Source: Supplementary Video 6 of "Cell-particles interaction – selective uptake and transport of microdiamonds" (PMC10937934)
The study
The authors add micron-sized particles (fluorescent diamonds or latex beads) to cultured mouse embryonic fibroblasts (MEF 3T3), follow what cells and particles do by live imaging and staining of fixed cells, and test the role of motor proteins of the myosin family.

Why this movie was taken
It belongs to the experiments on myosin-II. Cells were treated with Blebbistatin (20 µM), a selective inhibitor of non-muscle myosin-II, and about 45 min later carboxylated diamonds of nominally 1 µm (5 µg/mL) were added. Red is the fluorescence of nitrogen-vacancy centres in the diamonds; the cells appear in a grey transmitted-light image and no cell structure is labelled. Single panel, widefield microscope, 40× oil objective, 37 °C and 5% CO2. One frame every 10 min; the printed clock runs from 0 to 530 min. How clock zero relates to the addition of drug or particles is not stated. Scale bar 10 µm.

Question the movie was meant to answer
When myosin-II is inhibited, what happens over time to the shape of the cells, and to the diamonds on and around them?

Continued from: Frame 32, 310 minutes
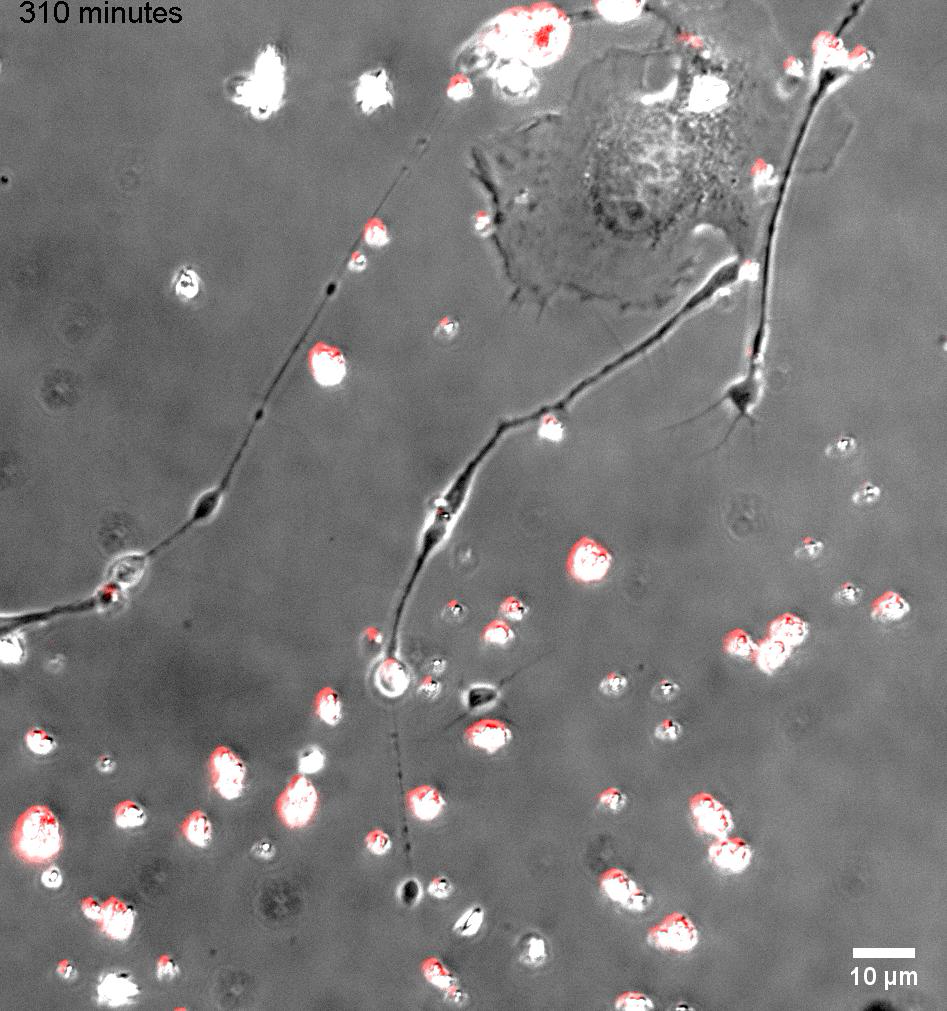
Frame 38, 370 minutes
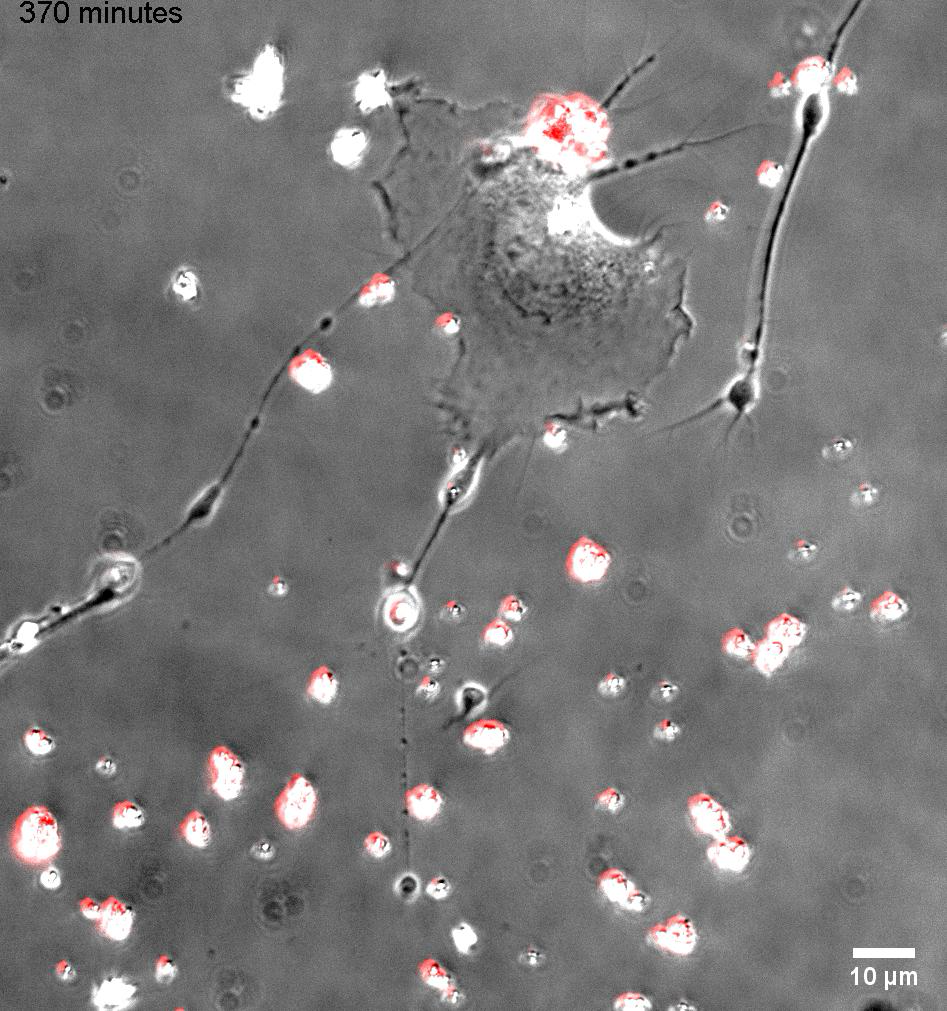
The central fibroblast has reversed, moving by protrusion back over its own tail. Its nucleus shifts about 20 µm as the fan advances between the two old processes, probably by actin assembly. Meanwhile the opposite side collapses into branched processes by 340–350 minutes, leaving a smooth concave rear by 370. The cell can thus still swap front and rear with myosin-II inhibited, though slowly and with trailing ends.

Most tail shortening comes from the sheet spreading along and absorbing the upper shaft from 330. The tail's swellings move only 6–11 µm toward the body, and the tip remains anchored. The fan also reaches the abandoned left thread around 340 and spreads across it; a diamond on the thread shifts about 10 µm away from the thread's free end, without obvious retrieval.

Particle transport is mixed. The large aggregate moves about 14 µm with the cell after 340, ending beside the nuclear region, and the clump without diamond fluorescence travels about 30 µm beside the nucleus. A similar clump leaves the aggregate and apparently lies on bare glass by 340, so some cargo is only loosely held. A smaller diamond probably moves outward with the fan's edge until 340, then cannot be followed. A substrate-bound one stays at the margin, so contact alone does not ensure gathering.

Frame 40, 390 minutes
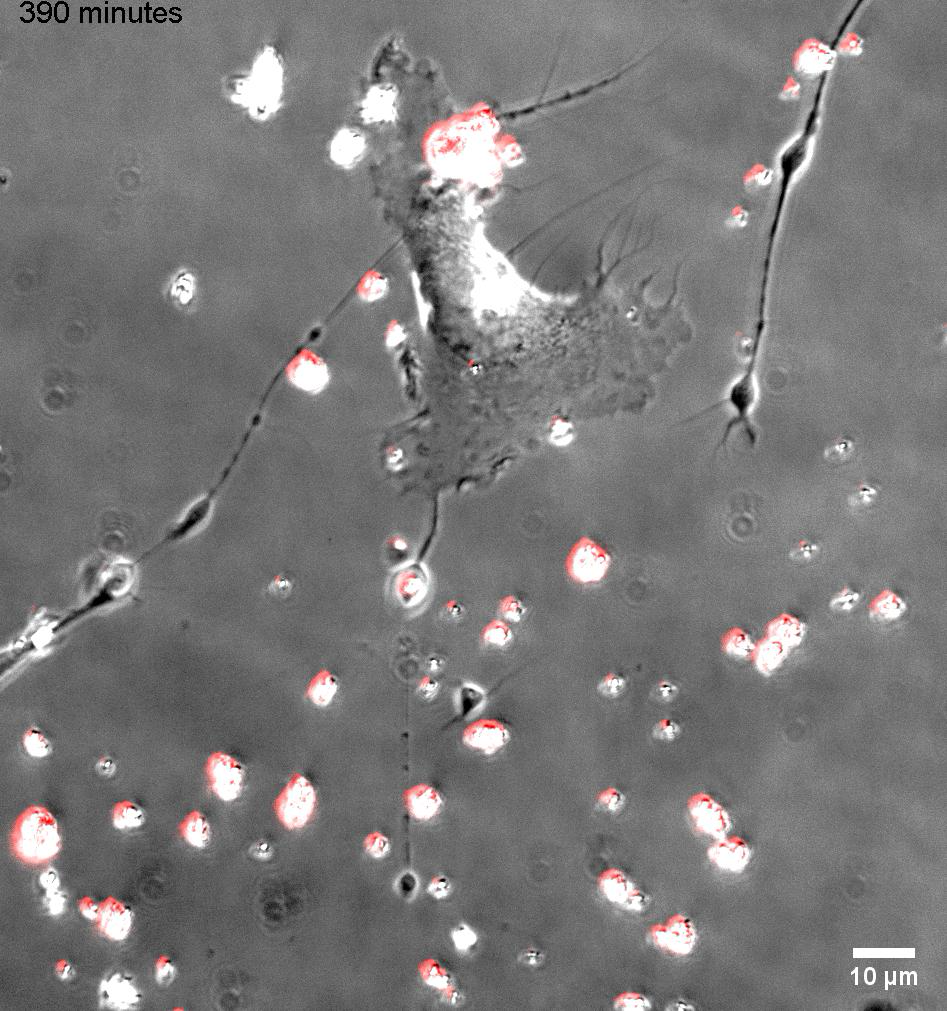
The central fibroblast keeps reversing, narrowing at its waist as protrusion concentrates at its lower end. Its concave rear margin shifts about 18 µm, stretching old processes into retraction fibres. The sheet pushes roughly 11 µm down-left over the tail, probably by actin assembly, while by 390 minutes the left flank has collapsed to a straight edge beside a ruffled strip. It uncovers the left thread, which stays in place, so that contact brought no retrieval. The upper wing narrows but persists, and loss of cortical tension may permit these separate lobes.

The tail is again mostly overrun: its upper swelling reaches the sheet at 380 and merges by 390, while the lower swelling moves only about 4 µm and the tip stays anchored.

One diamond at the tail junction probably travels about 15 µm inward, so inward transport persists. Another shifts about 9 µm outward with the strip, and the large aggregate rides about 17 µm with the cell. Whether either is internalised remains unclear.

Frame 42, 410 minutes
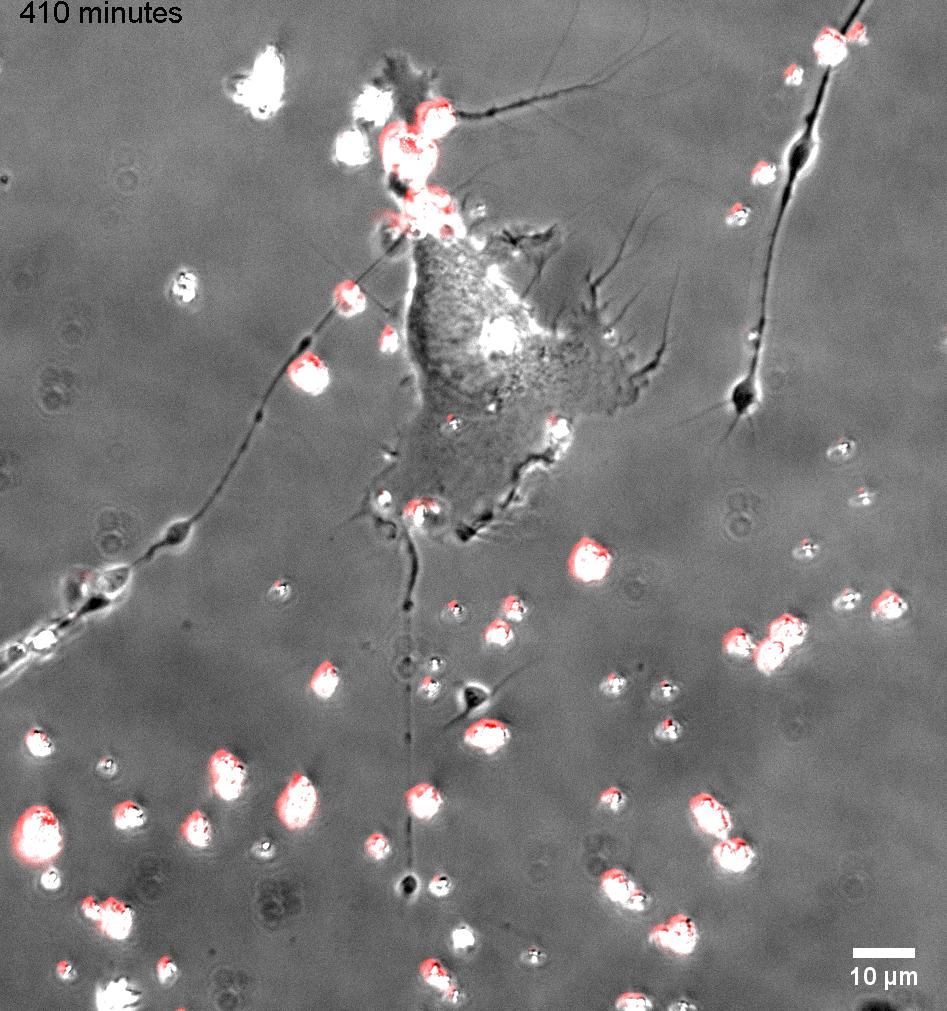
The central fibroblast continues along its tail, now feeding most of its area into one lower lobe. Its body shifts about 9 µm downward and the sheet's leading edge roughly as far, with ruffled rims on both flanks at 400 minutes and mainly on the right by 410. Actin assembly probably drives this. The diamond-bearing tail swelling travels about 12 µm inward, mostly after 400, and reaches the sheet, completing a journey of about 50 µm since 200 minutes; a thickened shaft remains below it and the tip still holds.

The other lobes lose area: the right wing withdraws about 7 µm after 400, leaving retraction fibres, and the upper wing thins to a neck. A small ruffle appears on the old rear, so stray protrusion persists.

The large aggregate is drawn out along the neck into a chain of clumps more than 20 µm long, arguing against a single internalised mass. The lamellar diamond moves about 10 µm with the body, so its place in the cell hardly changes, whereas the right-margin diamond stays fixed despite adjacent ruffling.

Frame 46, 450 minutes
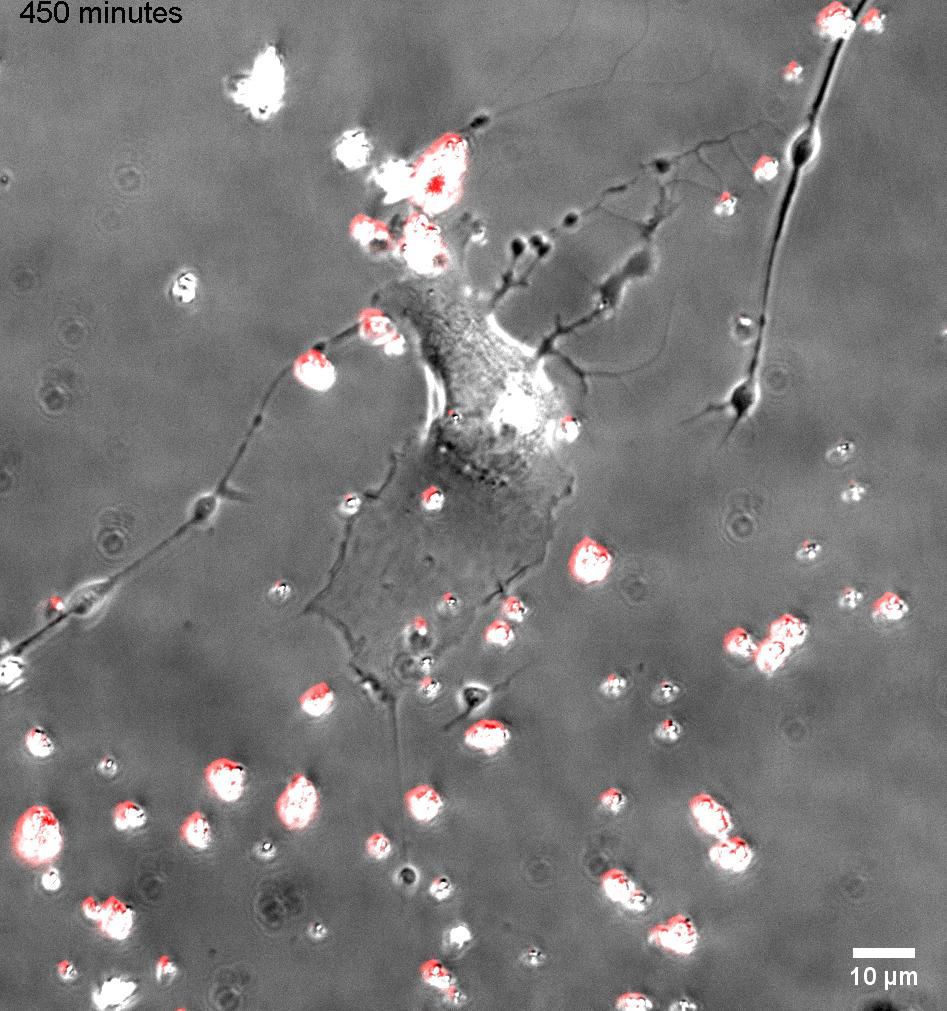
The central fibroblast now spreads mainly along its tail: its lower sheet advances about 27 µm while the body follows only 10–12 µm. Its right front ruffles strongly until 430 minutes, then flattens into a thin fan, consistent with new adhesions holding actin-driven protrusion down. The fan absorbs the upper tail shaft and bends the remaining thread; the tip still holds.

Stray protrusion continues elsewhere. A beaded process grows from the old rear to roughly 30 µm by 420 and 40 µm by 430, perhaps along retraction fibres. The right wing shrinks, sends out a narrow sheet by 440, then collapses into branched strands. The upper wing disappears and its diamond clumps move about 8 µm toward the body, so some rear retrieval occurs despite inhibition.

Near the tail junction, one diamond stays almost still while another probably rides about 18 µm outward with the sheet. The lamellar diamond stops travelling as the body passes it, and several substrate diamonds stay put as the fan reaches them, so contact does not ensure gathering.

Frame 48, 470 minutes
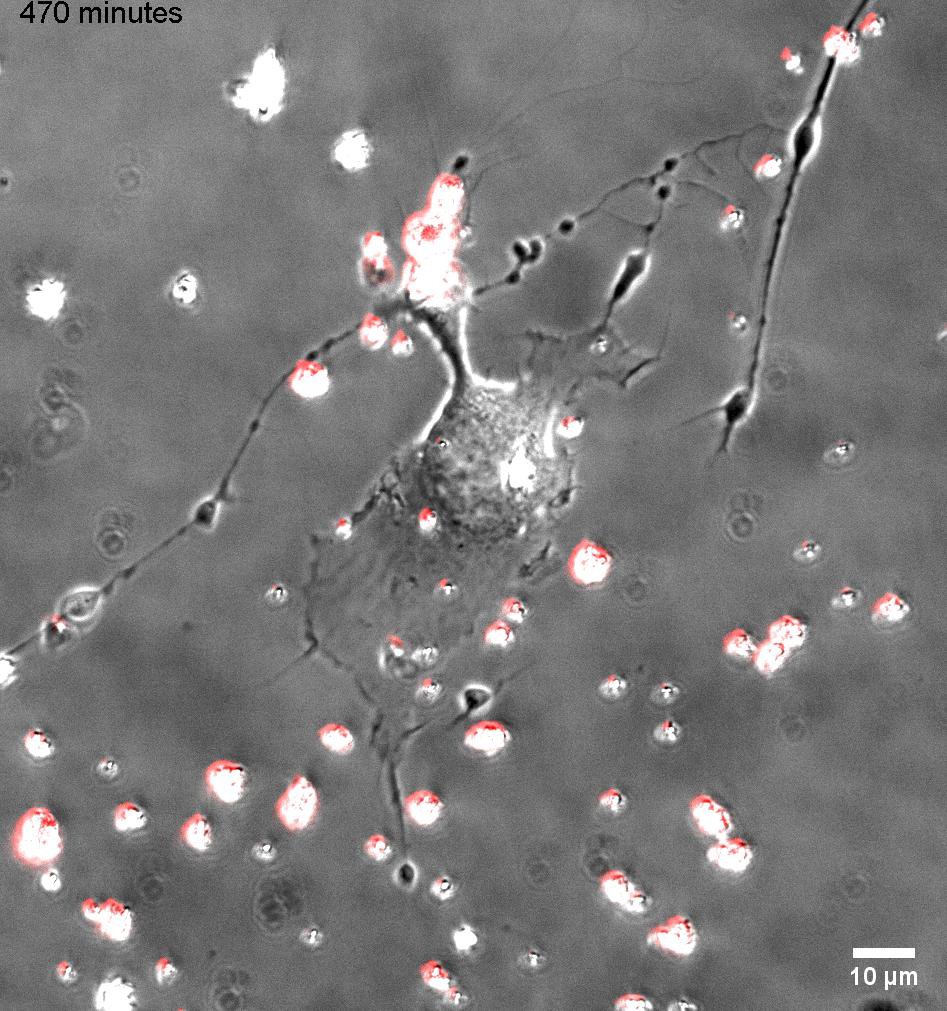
The central fibroblast is draining its old rear into its front: the nuclear region advances steadily, about 10 µm, while the broad upper body narrows to a neck about 5 µm wide, mostly after 460 minutes. Forward pull and membrane tension probably draw it out, since its attached far end does not follow freely; residual contractility is not excluded.

The front gains less, about 8 µm along the tail, and ruffles along its flanks. The remaining shaft thickens, probably as cytoplasm enters it, and a strand now links it to the teardrop fragment; the tip still holds. A thin sheet also appears by 470 minutes at the base of the right rear strands, so protrusion remains unconfined.

The aggregate compacts into a column and moves 6–8 µm toward the body. One non-fluorescent clump has left it, or been hidden. The lamellar diamond moves only 3 µm as the nuclear region catches up, whereas one outside the sheet shifts about 7 µm tailward, perhaps tethered to its edge.

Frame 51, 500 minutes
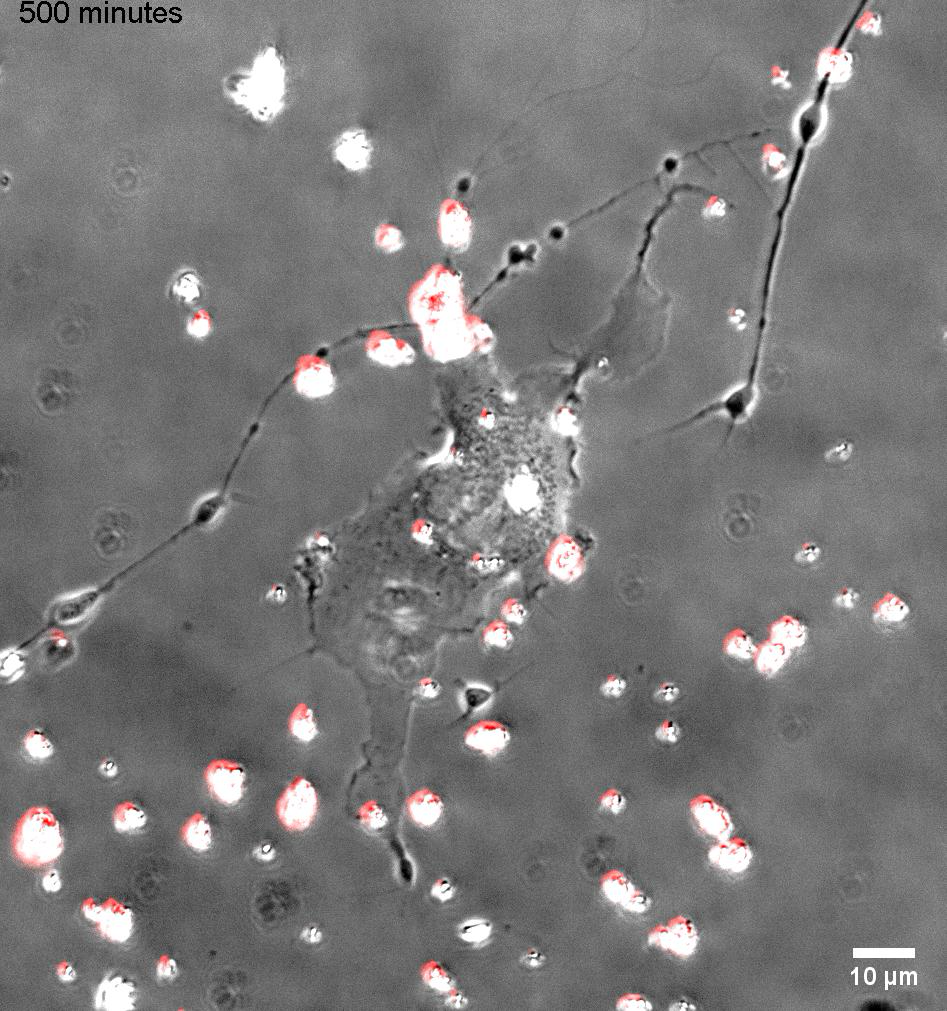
The central fibroblast is recovering part of its old rear: the neck shortens and widens from about 5 to 12 µm, filling with granular cytoplasm, so the draining seen at 470 minutes was not leading to separation. Release of its far end, with membrane tension or residual contractility, could explain this.

Protrusion still has no single front. The thin right-hand sheet spreads by 480 minutes, and by 490 the neighbouring swelling has vanished into it, probably supplying membrane and cytoplasm to the resulting leaf-shaped lobe. Meanwhile the lower sheet flattens another 15 µm or so of tail, leaving a short shaft and a tip that still holds.

The aggregate splits: most moves about 9 µm bodyward, while an upper clump lags on the old thread. A lamellar diamond moves about 7 µm toward the nuclear region, mostly by 480. After 490, as cell margins reach them, a large right-hand diamond and one beside the tail shift inward 4–6 µm. Gathering on contact therefore remains possible under inhibition, though uptake is unproven.

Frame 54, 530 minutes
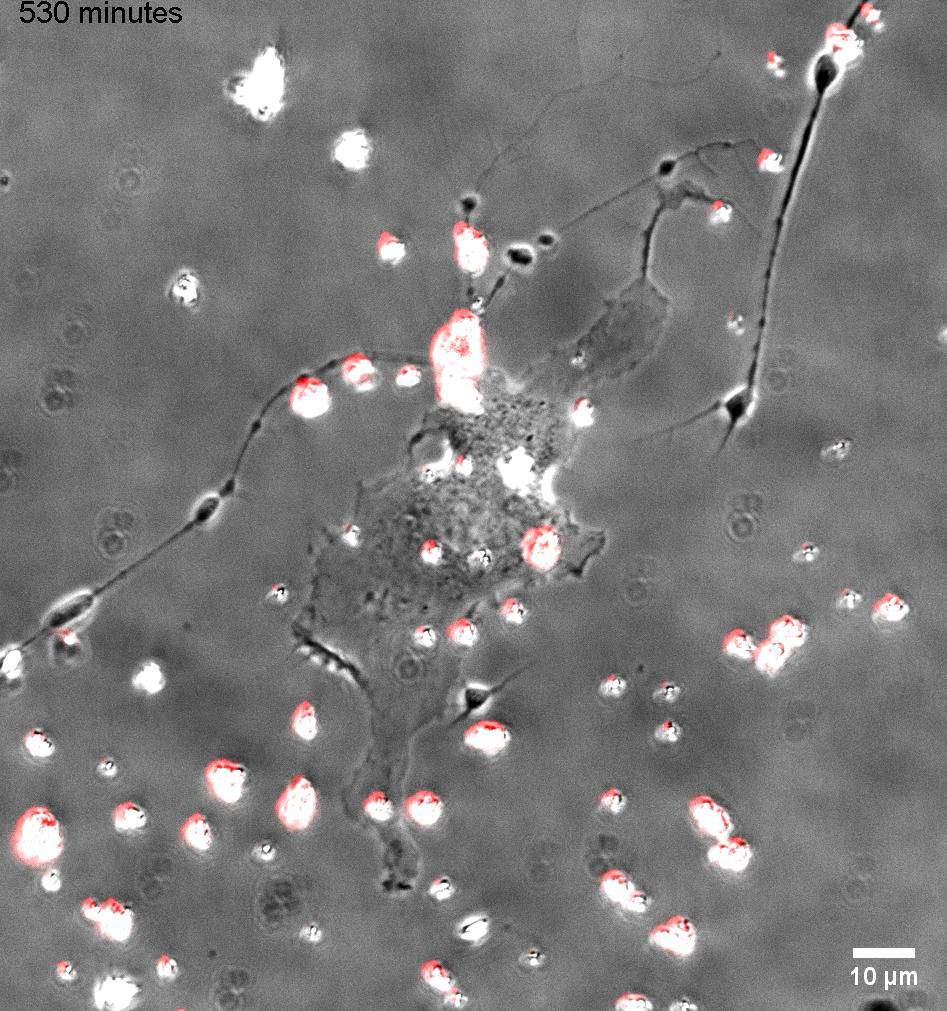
The central fibroblast finally recovers its tail by spreading over it rather than releasing it: the last shaft widens by 520 minutes and is a flat, ruffle-ended strip by 530, its tip still in place. The sheet also fills out to the teardrop fragment. Behind, the right lobe gains a broad base on the body, while a strip of the left front folds up after 520, so protrusion still has no single front.

Diamonds near the margins move inward more clearly now. The one beside the tail travels about 8 µm after 510 and another about 6 µm, while a close neighbour stays put. The large right-hand one moves about 4 µm to lie over the cell, and the aggregate 8 µm bodyward. Gathering thus persists under inhibition, probably by polymerisation-driven actin flow; uptake remains unproven.

The neighbour's swelling slides about 8 µm toward its off-view side while the foot holds, so cytoplasm returns without detachment there too.

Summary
Fibroblasts move by pushing a lamella forward with actin assembly, while myosin-II normally tensions the cortex and helps retract the rear. In blebbistatin the first process clearly continued and detachment seemed limiting. From 0 to 150 min the central cell advanced behind a broad fan, but its old ends were drawn into long, beaded processes, and the neighbour left similar tails as it moved out of view. Sheets also grew from the tail and flanks, collapsing within 10–20 min, probably through membrane tension. From about 200 min a sheet spread toward the former rear, and after 250 min a fan grew from the concave rear margin. By 370 min the cell had reversed, and by 530 min it had spread over its own tail, whose tip had slipped only about 10 µm, mostly by 180 min. Meanwhile a swelling with a diamond at its centre travelled about 50 µm up the tail to the cell (200–410 min). Other diamonds rode with the cell, moved inward, moved outward or were left behind, probably according to how firmly each was held by cell or substrate.

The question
The movie answers this partly. The shape result is clear: under the drug, cells keep protruding and moving but become elongated, branched and multi-lobed, with thin tails that persist for hours (0, 150, 310, 450 min). For diamonds, gathering continues but is uneven. Tail diamonds move bodyward (20–70 and 200–410 min), and marginal diamonds and the aggregate move inward by 530 min. Others are dropped (80 and 160 min) or stay put beneath or beside the sheet. The diamond centred in the tail swelling is probably wrapped by the process, but uptake cannot be judged without a membrane or depth signal. Companion movies help attribution: another blebbistatin-treated cell (Video 5) grows similar beaded tails, a cell rescued by washout (Video 12) shortens its long processes, and untreated cells (Videos 2 and 10, up to 3 h, with mixed particles) remain compact. The shape change is therefore probably due to myosin-II inhibition. Whether gathering is altered cannot be said from essentially one cell.

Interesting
First, the cell reverses and spreads back along its anchored tail. The tail may be a guiding track of retained adhesions and membrane; in other fibroblasts protrusions still follow fibres without myosin-II activity (PMC5662575). The reversal is certain; guidance is a guess. Cutting the tail by laser before reversal, or labelling paxillin and matrix, would test it.

Second, the diamond-bearing swelling climbs the tail at roughly 0.25 µm/min. This could be cytoplasm driven by membrane tension, or transport along microtubules. The movement is clear, its cause uncertain. Imaging cytosolic GFP and microtubules, with nocodazole or tension changes, could separate these.

Third, gathering may not be selective for diamonds. A clump without visible diamond fluorescence rests on the glass until 170 min, then rides with the cell beside the nucleus to the end, while the fluorescent aggregate stretches, splits and partly returns bodyward (410–530 min). Such clumps might be precipitated drug, since blebbistatin precipitates slowly above about 10 µM (PMC4886532); if so, the effective dose may be lower than stated. I am moderately sure the aggregate is not one internal mass; the clumps' identity is a guess. Imaging drug-only dishes, repeating with a soluble blebbistatin derivative, and an outside-only particle stain would test this.

